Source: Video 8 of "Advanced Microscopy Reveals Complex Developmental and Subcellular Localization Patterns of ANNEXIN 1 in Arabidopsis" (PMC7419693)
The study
The authors use several kinds of light microscopy to follow where GFP-tagged ANN1, a calcium-dependent phospholipid-binding protein, is found in organs, tissues and cells of Arabidopsis seedlings. The plants stably express ANN1-GFP from the ANN1 native promoter (proANN1::ANN1:GFP).

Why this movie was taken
It is a high-resolution view inside a living trichoblast (the root epidermal cell type that makes root hairs) during root hair initiation, when a bulge forms on the cell. No treatment is mentioned. Single panel, lattice light-sheet microscopy. The only marker is ANN1-GFP, shown in false colour, apparently from dark purple (low) to yellow (high). Each frame should be a deconvolved maximum intensity projection of 161 slices, 0.25 µm apart. The printed clock runs from 00:00 to 00:19 "sec" over 20 frames; the methods give 4.4 s intervals for 272 time points (about 20 min), so the real time scale is unsure. Scale bar 10 µm.

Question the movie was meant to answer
Where in the trichoblast is ANN1-GFP during root hair initiation, and does its distribution change over time?

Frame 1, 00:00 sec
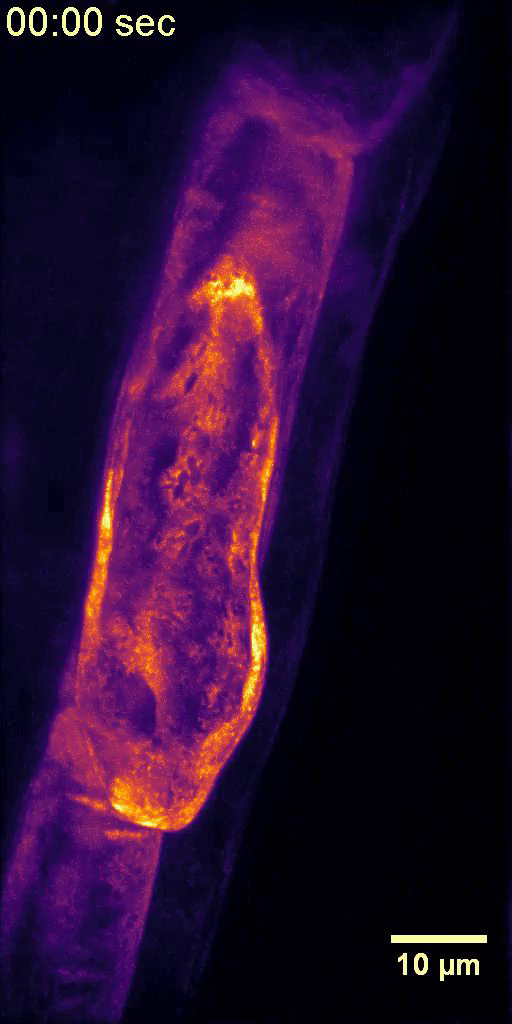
The cell in view is a root-hair-forming epidermal cell, a trichoblast, caught as it starts to push out a bulge. Like other elongating root cells, it probably holds a large vacuole that presses most of the cytoplasm into a thin cortical layer and strands. In root hair initiation generally, ROP GTPase marks a patch of plasma membrane, usually toward the rootward end of the cell. The wall there loosens and acidifies, while calcium, reactive oxygen, actin and vesicle delivery support outgrowth. ANN1 can bind acidic phospholipids when calcium rises, so it could link calcium to membranes at this site; the movie asks whether it gathers there and whether its distribution shifts.

The outer wall already bows out near one end, so initiation is under way. ANN1-GFP is strongest in the cortical layer lining the bulge, but also along the opposite side, at the nearby end wall and in a patch toward the other end, so it is not confined to the bulge. Inside, it fills a cytoplasmic meshwork around unlabelled gaps, probably organelles and vacuole. Neighbouring cells are much dimmer. Because the projection adds edge-on cytoplasm to the rim, this layer cannot be assigned to the plasma membrane itself.

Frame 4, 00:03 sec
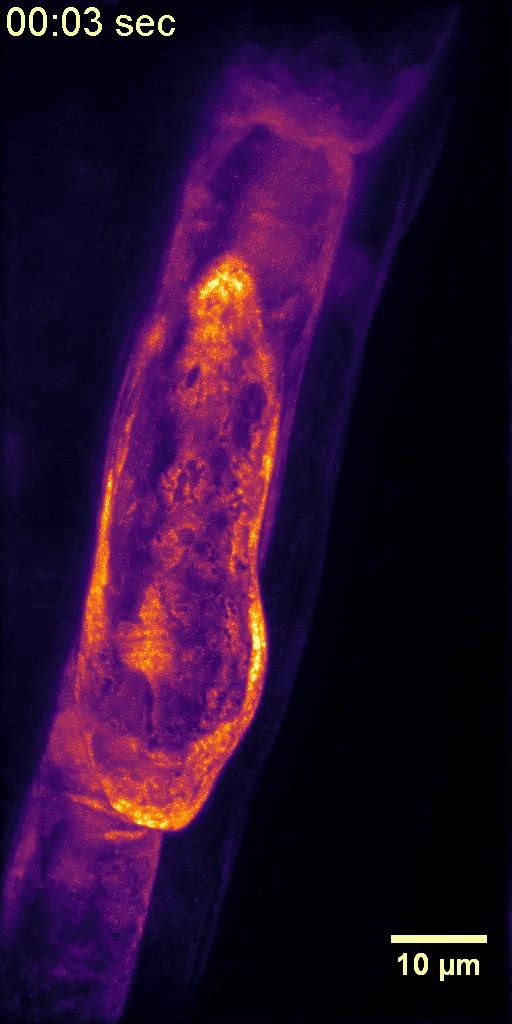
The trichoblast is rearranging its inner cytoplasm while its growth site holds steady. ANN1-GFP stays strong along the bulge lining and the nearby end wall. The bulge does not measurably enlarge, as expected if only seconds pass: another trichoblast filmed in this study advanced its bulge by only about 0.1-0.2 µm per minute at this stage.

The ANN1-rich patch toward the far end changes stepwise from an irregular band into a rounded cap, and the cytoplasm beneath it becomes more continuous. An oval unlabelled gap in that cytoplasm, probably an organelle, shifts just over 1 µm toward the cap, so material is really moving that way. A cortical strand on the side opposite the bulge also extends toward that end, and beside it a dark region, probably a vacuolar lobe, opens in the last step. Nearer the bulge, a diffuse cytoplasmic mass gathers into a compact patch, still tied to the end-wall cytoplasm by a thin strand.

Actin-myosin streaming and reshaping vacuole could together produce this, carrying ANN1 with the cytoplasm; new membrane binding is not needed. A mid-cell rosette of unlabelled gaps, possibly clustered organelles, stays recognizable, so not everything is swept along equally.

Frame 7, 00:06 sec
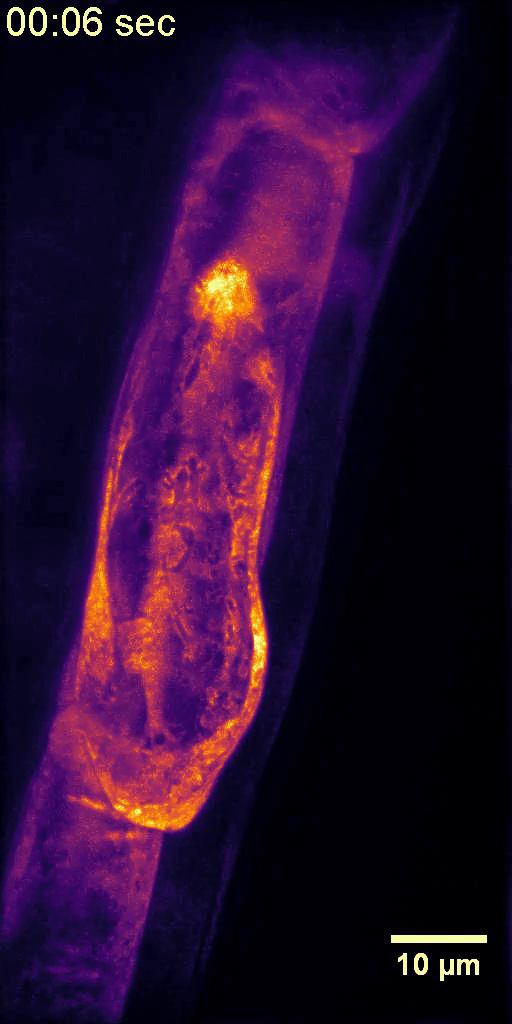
The trichoblast keeps redistributing its cytoplasm, and a vacuolar lobe probably widens along the side opposite the bulge. A long dark region there grows by about two thirds. The cortical strand beside it loses its ANN1-rich tip toward the far end and thickens slightly into a wedge level with the bulge, so the lobe may be displacing cytoplasm, with some flowing back along that side.

The far-end cap fills out into a rounder, granular mass, its ANN1-rich area about half as large again, while its connections to the cytoplasm below thin; on the bulge side, the cortical layer now ends in a separate knob. The cap may be pooled cytoplasm. A nucleus there is less likely, because in other Arabidopsis trichoblasts it sits near the cell centre and moves toward the initiation site (PMC13596882), but no nuclear marker settles this.

The thin strand between the patch near the bulge and the end-wall cytoplasm straightens, brightens and branches at its foot. It resembles a transvacuolar strand, probably organized by actin, between vacuolar lobes. The mid-cell rosette persists.

The bulge keeps its shape and strong ANN1-GFP lining, without clear further enrichment.

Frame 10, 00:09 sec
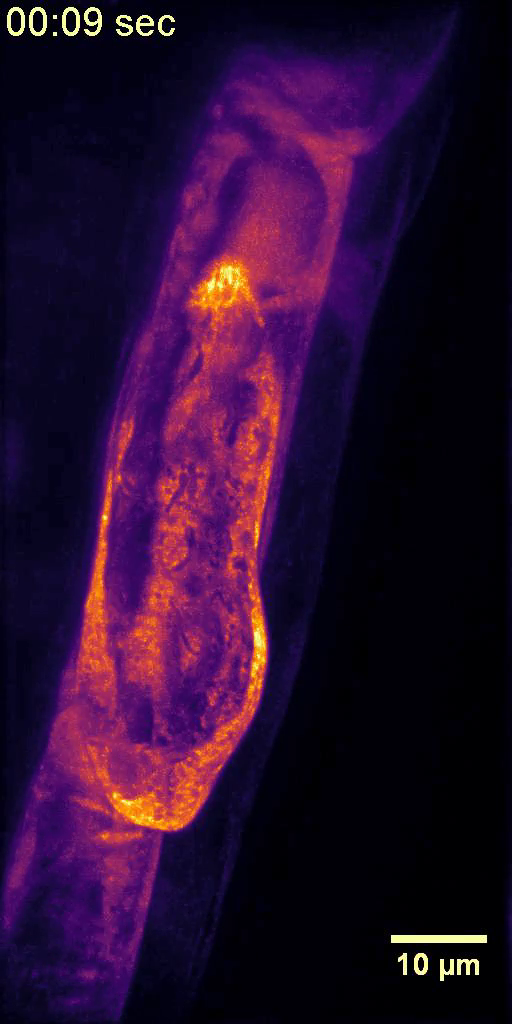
The trichoblast keeps shifting its inner cytoplasm, and the far-end, ANN1-rich mass first contracts, then opens out. It shrinks to a smaller, dense ball, and in the last step flares into a flatter cap with a thin strand descending on the bulge side, over a dimmer rounded region. A faint strand also comes to cross from the cap's base to the bulge-side wall, so the cap is probably suspended among several cytoplasmic strands, well short of the far end wall. Below it, ANN1-containing cytoplasm fills in toward mid-cell, and the separate knob blends back into the cortical layer. The repeated reshaping suggests a mobile cytoplasmic pool, perhaps draped over a vacuolar lobe, rather than a fixed membrane domain.

Near the bulge, the strand to the end wall loses definition, while the long dark region opposite the bulge, probably a vacuolar lobe, enlarges further. The mid-cell rosette loosens as its short, rod-like gaps rearrange. Their micrometre-scale size would suit mitochondria, though nothing labels them.

The bulge lining stays strongly ANN1-rich without visible outgrowth, so the stable enrichment there persists while the interior turns over.

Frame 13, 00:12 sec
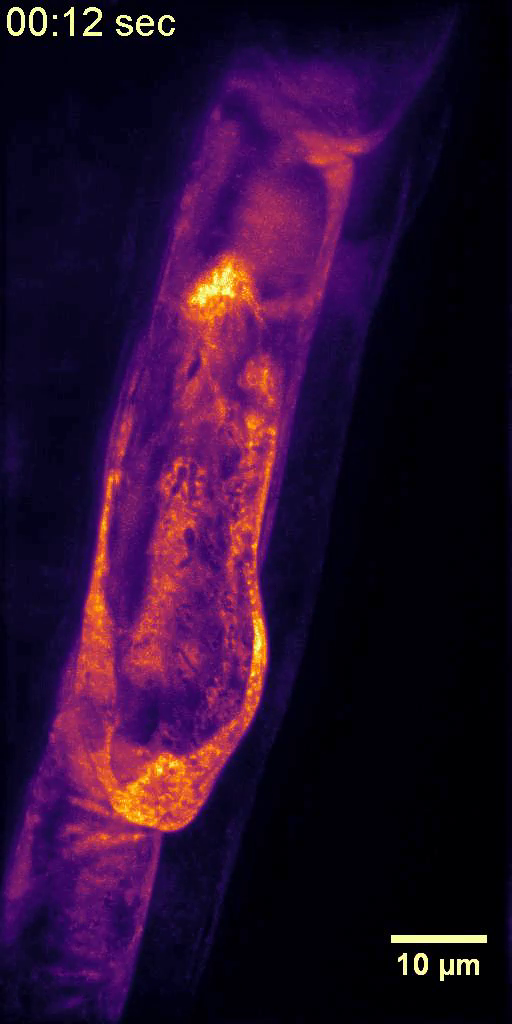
The trichoblast now pools ANN1-rich cytoplasm at the end wall nearest the bulge. A thin crescent there thickens step by step into a rounded, granular mass with a sharp inner edge, its ANN1-rich area growing by about half. At the same time, the strand that ran from the patch near the bulge to this end wall disappears, and the dark pockets on either side of it join into one about twice as large, as if two vacuolar lobes now meet. The patch itself dims, so its cytoplasm may have drained to the end wall, although tonoplast reshaping could also stack more cytoplasm into the projection. A narrow strand opposite the bulge links the mass to the cortical wedge, and the long dark lobe on that side shrinks.

Toward the far end, the cap becomes more intense and slants into a wedge, while the cytoplasm below it thins into strands. On the bulge side, the cortical layer pinches off its knob again, consistent with reversible streaming. The mid-cell rosette tightens around its rod-like gaps, suggesting an organelle cluster that loosens and regroups.

The bulge keeps its shape and ANN1-rich lining, so the redistribution is in the interior, not at the growth site.

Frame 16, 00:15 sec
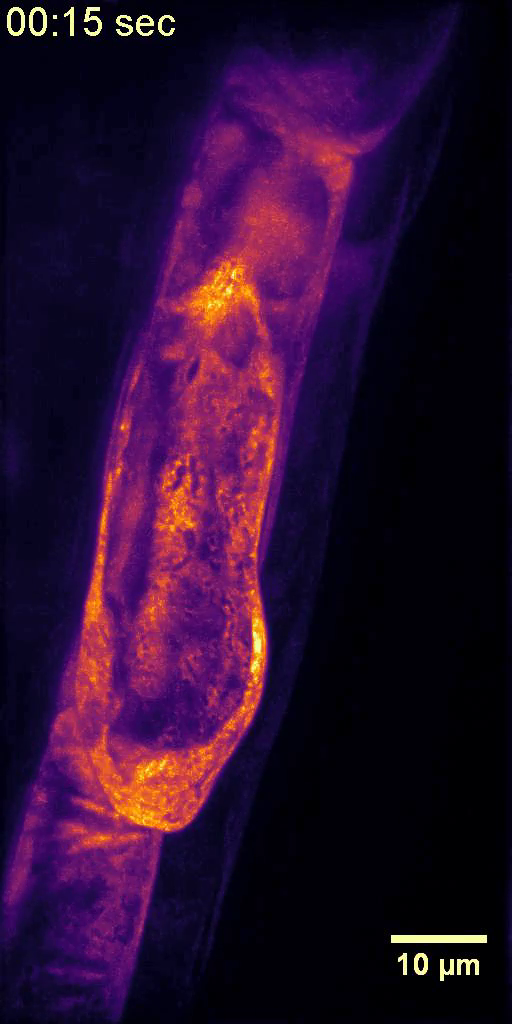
The trichoblast keeps its cytoplasm pooled at the end wall nearest the bulge, but the pool shifts internally. The ANN1-rich mass enlarges a little more until 00:14 while its densest part moves away from the bulge side, and only in the last step does it begin to shrink, under the probable vacuolar lobe. The far-end cap dims and frays at 00:14, then partly regathers; its strand on the bulge side thickens down to the cortical layer, arching over a rounded, dimmer region, and a faint arm reaches from the cap toward the opposite wall. The knob merges into the cortical layer again. These reversals fit streaming along strands and a reshaping vacuole better than stable ANN1 binding.

At mid-cell, ANN1-GFP brightens in and just below the rosette, mostly in the last two steps. The rosette and a nearby oval gap hold their positions to within about half a micrometre, so these organelles may be tethered while cytoplasm moves around them. The long dark region opposite the bulge shrinks further as a faint band develops within it, perhaps a thin cytoplasmic sheet over the vacuole.

The bulge keeps its shape and strongly ANN1-rich lining, making it the steadier site of enrichment.

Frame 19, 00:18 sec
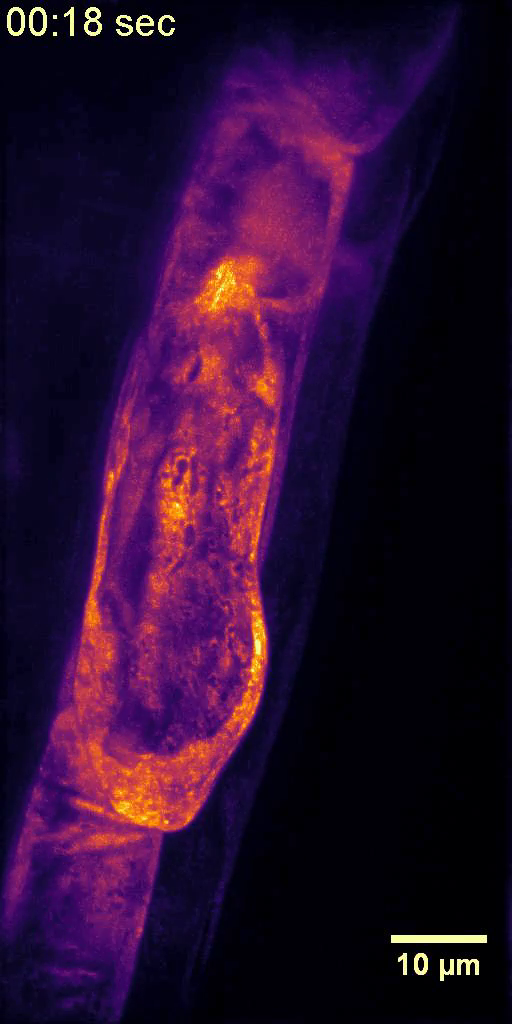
The trichoblast keeps its cytoplasm circulating, and the pool at the end wall nearest the bulge now disperses: its ANN1-rich area falls by about a third, leaving a more even crescent, while fine cytoplasm invades the dark pocket beside it. Toward the far end, the cap first contracts into a dense wedge, then its flank opposite the bulge withdraws while its other shoulder broadens. Beneath it, the rounded dim region loses its clear outline as ANN1-containing cytoplasm fills part of it. The knob at the foot of the arching strand separates again, and cytoplasm condenses around the oval gap beneath the cap. Streaming and shifting vacuolar lobes probably explain these reversals.

The mid-cell rosette stays within a micrometre of its place but tightens into a ring around a few unlabelled gaps, so its organelles probably move locally within an anchored cluster.

The bulge neither enlarges visibly nor loses its ANN1-rich lining. Beside the reversals there is one slower trend: since 00:03 the interior level with the bulge has dimmed by about a sixth while mid-cell has brightened by about a fifth, so cytoplasm has probably shifted away from the bulge's interior. ANN1 shows sustained cortical enrichment there, but no progressive recruitment.

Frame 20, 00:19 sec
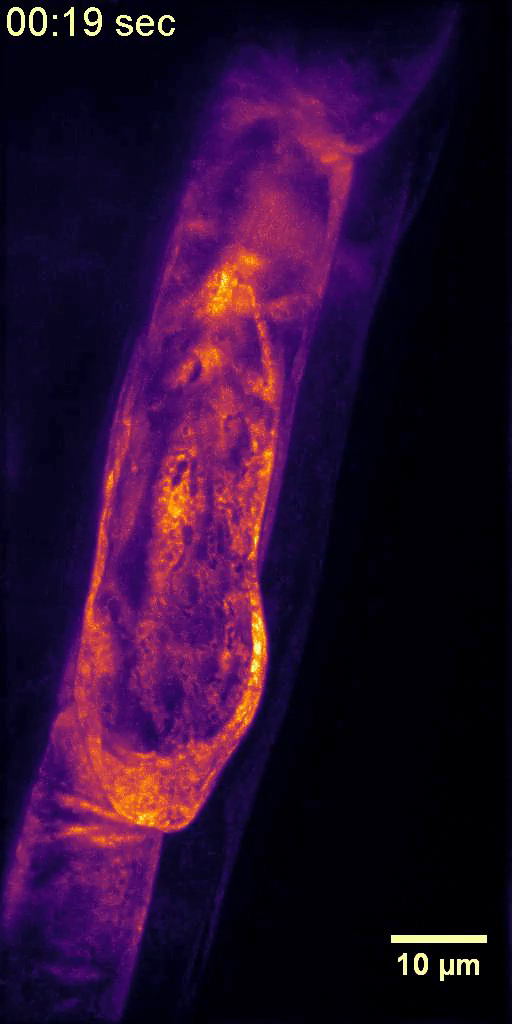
The trichoblast is still remodelling its inner cytoplasm in this last step. Near the far end, the compact ANN1-rich cap loosens into a granular body and a separate smaller lobe. The strand on its bulge side becomes more continuous, and the knob at its foot spreads and tapers into it. Darker space reopens beside the strand, while the cytoplasm hugging the oval gap stands out more. Cytoplasm is probably moving along an actin-supported strand as vacuolar lobes shift between strands. At mid-cell, the rosette's ring opens slightly without leaving its place, and in the bulge's interior a fine cytoplasmic mesh extends across part of the dark pocket.

The bulge lining stays ANN1-rich and its outline unchanged. ANN1's distribution therefore does change, mainly in the interior, while its cortical enrichment at the growth site persists. Without a calcium reporter, membrane marker or free-GFP control, calcium-dependent membrane binding there cannot be separated from locally thick cytoplasm.

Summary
The trichoblast is starting a root hair: its outer wall already bows out near one end at 00:00. In root hair initiation generally, ROP-marked membrane, calcium, actin and vesicle delivery support local outgrowth. ANN1 could couple calcium to acidic phospholipids there, and it is also needed for a radical-activated calcium conductance at the root hair apex (PMC4844307). Throughout, ANN1-GFP stays strong in the cortical layer lining the bulge. The bulge does not visibly enlarge, but over seconds it would not be expected to.

The interior keeps rearranging, probably by actin-myosin streaming between shifting vacuolar lobes. The ANN1-rich cap toward the far end fills out by 00:06, contracts and flares by 00:09, slants into a wedge at 00:12, frays at 00:14 and splits into two lobes at 00:19. A probable vacuolar lobe opposite the bulge opens until 00:08-00:09, then shrinks until 00:15. A thin strand to the end wall near the bulge, present from the start, is clearest around 00:04-00:07 and fades by 00:12, when dark pockets beside it merge. Cytoplasm pools at that wall from 00:10, peaks at 00:14 and disperses by 00:18. Meanwhile, a mid-cell rosette of unlabelled gaps, perhaps organelles, persists.

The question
The movie answers partly. ANN1-GFP lines the bulge strongly in all frames, its mean display brightness varying by only a few percent. It is also in the cortex opposite, at the nearby end wall, in the far-end cap and in the internal meshwork, so it is not exclusive to the growth site; other work finds ANN1 mostly cytosolic (PMC4844307). Its distribution does change in the interior: pools form and disperse, and from 00:03 to 00:18 the interior level with the bulge dims by about a sixth while mid-cell brightens by about a fifth. The lining shows no progressive enrichment. Because the bulge exists from the start, recruitment before it formed cannot be judged. Projection and missing membrane or free-GFP controls leave plasma membrane binding unresolved.

The 272-step, 4.4 s schedule matches the companion movie of an elongating trichoblast, not this one. That cell's cytoplasm changes in one such step about as much as this one does in five frames, so the printed seconds are plausible, though different cells may stream at different speeds.

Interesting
The mid-cell rosette loosens and tightens but stays within about a micrometre of its place while surrounding cytoplasm moves. Its organelles may be anchored, perhaps by actin or to the nucleus, which in other trichoblasts starts near the cell centre and moves to the initiation site after bulging (PMC13596882). I am confident that it persists, but unsure what it contains. Mitochondrial, plastid and nuclear markers, plus latrunculin B, would test this.

The far-end cap repeatedly reshapes but stays in one area, short of the far end wall. It may be cytoplasm held where strands meet or draped over a vacuolar lobe; a nucleus there is less likely. Confidence in the reshaping is high and in any identity low; nuclear and tonoplast markers with single optical sections would decide.

ANN1-GFP is much brighter in this trichoblast than in its lateral neighbours, and about twice as bright as in the next cell across the end wall nearest the bulge. The same study's other recordings show bright trichoblasts beside dim neighbours before any clear bulge, so the lateral contrast probably belongs to trichoblasts generally rather than beginning with initiation. Confidence is moderate for the contrast and low for its cause, since cytoplasmic volume and depth could contribute. A proANN1 nuclear reporter with free GFP as a volume control would separate these.

